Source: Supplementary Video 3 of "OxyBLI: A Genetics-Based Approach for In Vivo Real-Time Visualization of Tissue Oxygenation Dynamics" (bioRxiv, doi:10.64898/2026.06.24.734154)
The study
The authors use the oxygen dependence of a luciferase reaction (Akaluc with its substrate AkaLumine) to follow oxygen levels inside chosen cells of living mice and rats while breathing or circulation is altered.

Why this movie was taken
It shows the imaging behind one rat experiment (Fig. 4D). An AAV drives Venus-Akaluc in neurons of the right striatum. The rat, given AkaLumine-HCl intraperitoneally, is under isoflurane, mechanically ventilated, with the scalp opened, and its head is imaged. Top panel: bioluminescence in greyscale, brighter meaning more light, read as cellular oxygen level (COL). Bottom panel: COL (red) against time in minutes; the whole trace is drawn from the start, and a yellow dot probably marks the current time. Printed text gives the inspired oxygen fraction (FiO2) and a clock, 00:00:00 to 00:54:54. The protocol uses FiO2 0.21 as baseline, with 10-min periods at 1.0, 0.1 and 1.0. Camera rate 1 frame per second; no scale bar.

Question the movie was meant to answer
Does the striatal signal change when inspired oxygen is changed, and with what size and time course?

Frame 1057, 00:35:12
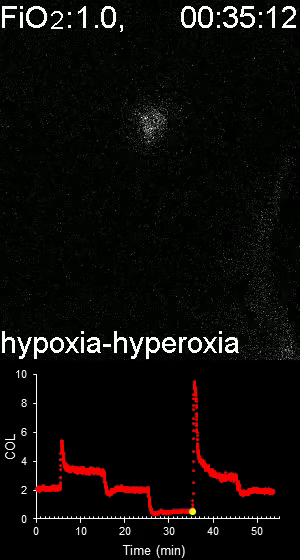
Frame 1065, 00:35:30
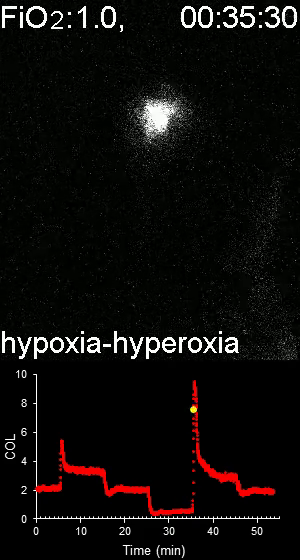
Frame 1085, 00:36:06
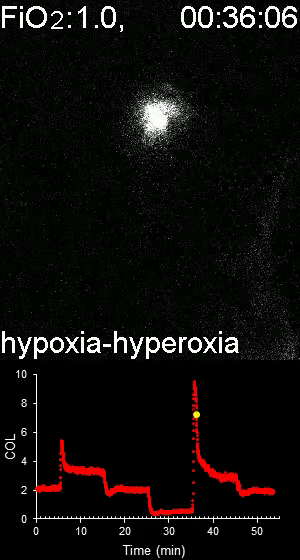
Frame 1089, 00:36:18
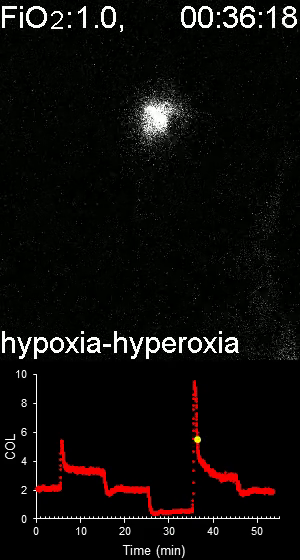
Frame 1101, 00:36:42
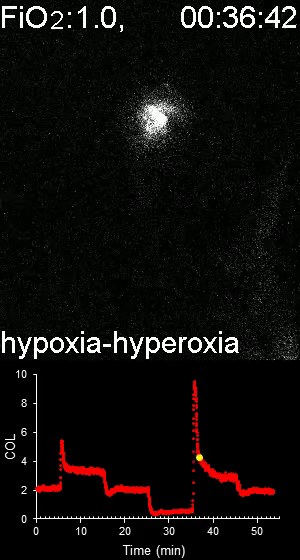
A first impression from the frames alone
Pure oxygen after hypoxia gives a crest about 1.7 times that after air, flat-topped, with a two-phase decay. On the same inspired gas, COL crests above 9 after hypoxia but near 5.4 after air. It stays above 9.0 from about 35:42 to 35:54, then falls with increasing speed. It loses about 5 units within a minute and then takes several minutes to reach the earlier plateau. The first surge settled in about a minute and a half. The protocol does not predict this memory of hypoxia. Hypoxia-dilated vessels could be carrying oxygen-rich blood before regaining tone, or AkaLumine spared while Akaluc was slow could be burning off. The brief flat top followed by an accelerating fall looks more like delayed vessel closure than simple burn-off, which would fall fastest at the start, but this is inference. If spared substrate contributes, 9.3 overstates the oxygen rise.

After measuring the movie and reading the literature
Oxygen after hypoxia briefly overshoots in rat brain
When this rat was switched from too little oxygen to pure oxygen, the oxygen-dependent glow of its brain cells jumped 1.7 times higher than after ordinary air and mostly faded within a minute, although measured blood flow was still rising; the paper already reports the jump and plots the mismatch with flow.

The brain glow in this movie depends on oxygen, and the question is whether recent hypoxia changes the answer to pure oxygen. It does. After air the trace crests at 5.40; after ten minutes of 10% oxygen it crests at 9.30, 1.72 times higher. The pixels agree and understate it through clipping. The fall has a fast part (about 11 s) and a slow part (about 2.6 min). The 'flat top' is a shoulder sloping for about 20 s; the other plotted rat has sharp peaks, so it cannot carry an argument.

Two things speak first against any confident story. An oxygen probe in the same region showed no early crest in two of two recordings; the authors blame slowness and damage. And nothing measured capillary flow, oxygen consumption or light transmission.

The first reader proposed dilated vessels closing late. Flow was recorded in the same rat, on the other side of the brain, and it divides that idea. Flow climbs far above baseline after hypoxia and falls slightly after air, so extra delivery can explain a higher crest. But the glow loses more than half its height before flow peaks. COL crests before flow in five of five plotted surges on pure oxygen after hypoxia, though these come from only two rats. In a third rat, blood return without any gas change gave the same order. Bulk vessel closure is therefore not the cause of the fast fall, and pure oxygen is not needed for such a fall.

Spared substrate is allowed by arithmetic but made unlikely by detached ears, which under the same gases give no second crest. No luciferase flash appears at oxygen steps in eight of eight ex vivo traces, although slow diffusion could hide one. In Fig. 5 an enlarged surge starts from higher COL than the first, with flow doubled. This goes against the authors' statement that preceding COL sets the overshoot, but it is one rat.

What ends the surge is untested: capillary bypass (the authors' model, conceded to be uncertain in brain), recovering consumption, or dimming by incoming blood. Ex vivo light also rises faster than oxygen, so 1.7 times the light may be less oxygen than that.

The finding itself is not new: it is Fig. 4D, it holds in six of six rats, and the mismatch with flow is discussed. Related overshoots are known in asphyxiated lambs, rat limbs and tumours. Decisive next: an oxygen-independent red light source at the same site, a fast oxygen probe, and flow on the same side.

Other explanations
1. Spared AkaLumine burning off: about 10% as main cause. For: excess area (7.8 COL.min) is less than the light lost in hypoxia (15.3), so the budget allows it; baseline falls over the successive protocols in this rat (about 32, 20, 17). Against: none of the three displayed ex vivo hypoxia-to-1.0 recordings (Fig. 3D; Fig. S2A, both ears; Fig. S2B) has a second crest; the shoulder comes before the steep fall; Fig. 5's enlarged third crest follows 5 min of air. The ear is slow and not brain, so not a strict exclusion. One ex vivo surge AFTER AIR (Fig. 3D, first) does sag from about 10.8 to 8.5, so some non-vascular decline exists.
2. Luciferase flash on oxygen return (recalled chemistry; search 29 found no paper): 5%. Against: no flash at upward oxygen steps in 8 of 8 ex vivo Akaluc traces of Fig. S3; enlarged crest in Fig. 5 without hypoxia immediately before; smaller crest in anaemia. Slow diffusion could hide a flash ex vivo.
3. Optics: oxyhaemoglobin passes more red light than deoxyhaemoglobin, and later blood-volume increase dims it. Established optics, application inferred. About 30% as substantial contributor, 10% as main cause. For: direction and timing suit the rise, the fall, and Fig. 8A; I found no correction in the text searched. Against: radial profile at matched COL is nearly the same after air and after hypoxia (3.27 against 3.37), a weak test because of clipping and compression. In Fig. 8B COL rises WITH flow, which dimming alone does not give.
4. Oxygen consumption low just after hypoxia, recovering in a minute: 20% as contributor, untested. Fig. 8A's fall without inspired hypoxia leans slightly against it, though bleeding had lowered delivery.
5. Rendering or camera artefact: under 2%; 6 of 6 rats and 1 mouse movie.
6. No real tissue surge: OxyLite, no early crest in 2 of 2 recordings. 15%. Unresolved.

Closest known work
Nearest: the source preprint (10.64898/2026.06.24.734154), opened; same finding, same trace.
PMC11584996, opened in passages: asphyxiated lambs resuscitated in 100% oxygen; transient marked cerebral hyperoxia with carotid flow overshoot. Same: oxygen after hypoxia plus overperfusion. Differs: cardiac arrest, NIRS, lasts minutes, flow and oxygen move together.
PMC5558004, opened in passages: reactive hyperoxia after limb occlusion in rats, phosphorescent sensor, NIRS and laser Doppler. Differs: muscle ischaemia, sensor peak at 71-95 s.
PMC3723249, opened in passages: firefly luciferase tumour signal higher after tourniquet release than before. Differs: tumour, two time points.
Left as new: nothing about the crest itself; only the reading that flow at onset, not preceding COL, sets its height, resting on one rat.

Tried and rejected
Clipping as cause of the shoulder: image clips, but the separate plotted trace slopes. Background or gain change: background does not follow. Light-spread test for blood absorption: profiles nearly equal, weak test. Substrate budget: does not exclude burn-off. Movie 2 ear regions in vivo: compression steps, unusable; brain, paw and detached ear usable. 'Two other rats' in my first draft was wrong: Figs 5 and 8C are the same rat, #14. Searches for an earlier brain PO2 overshoot on pure oxygen after hypoxia, or luciferase flash on oxygen return, gave no closer paper.

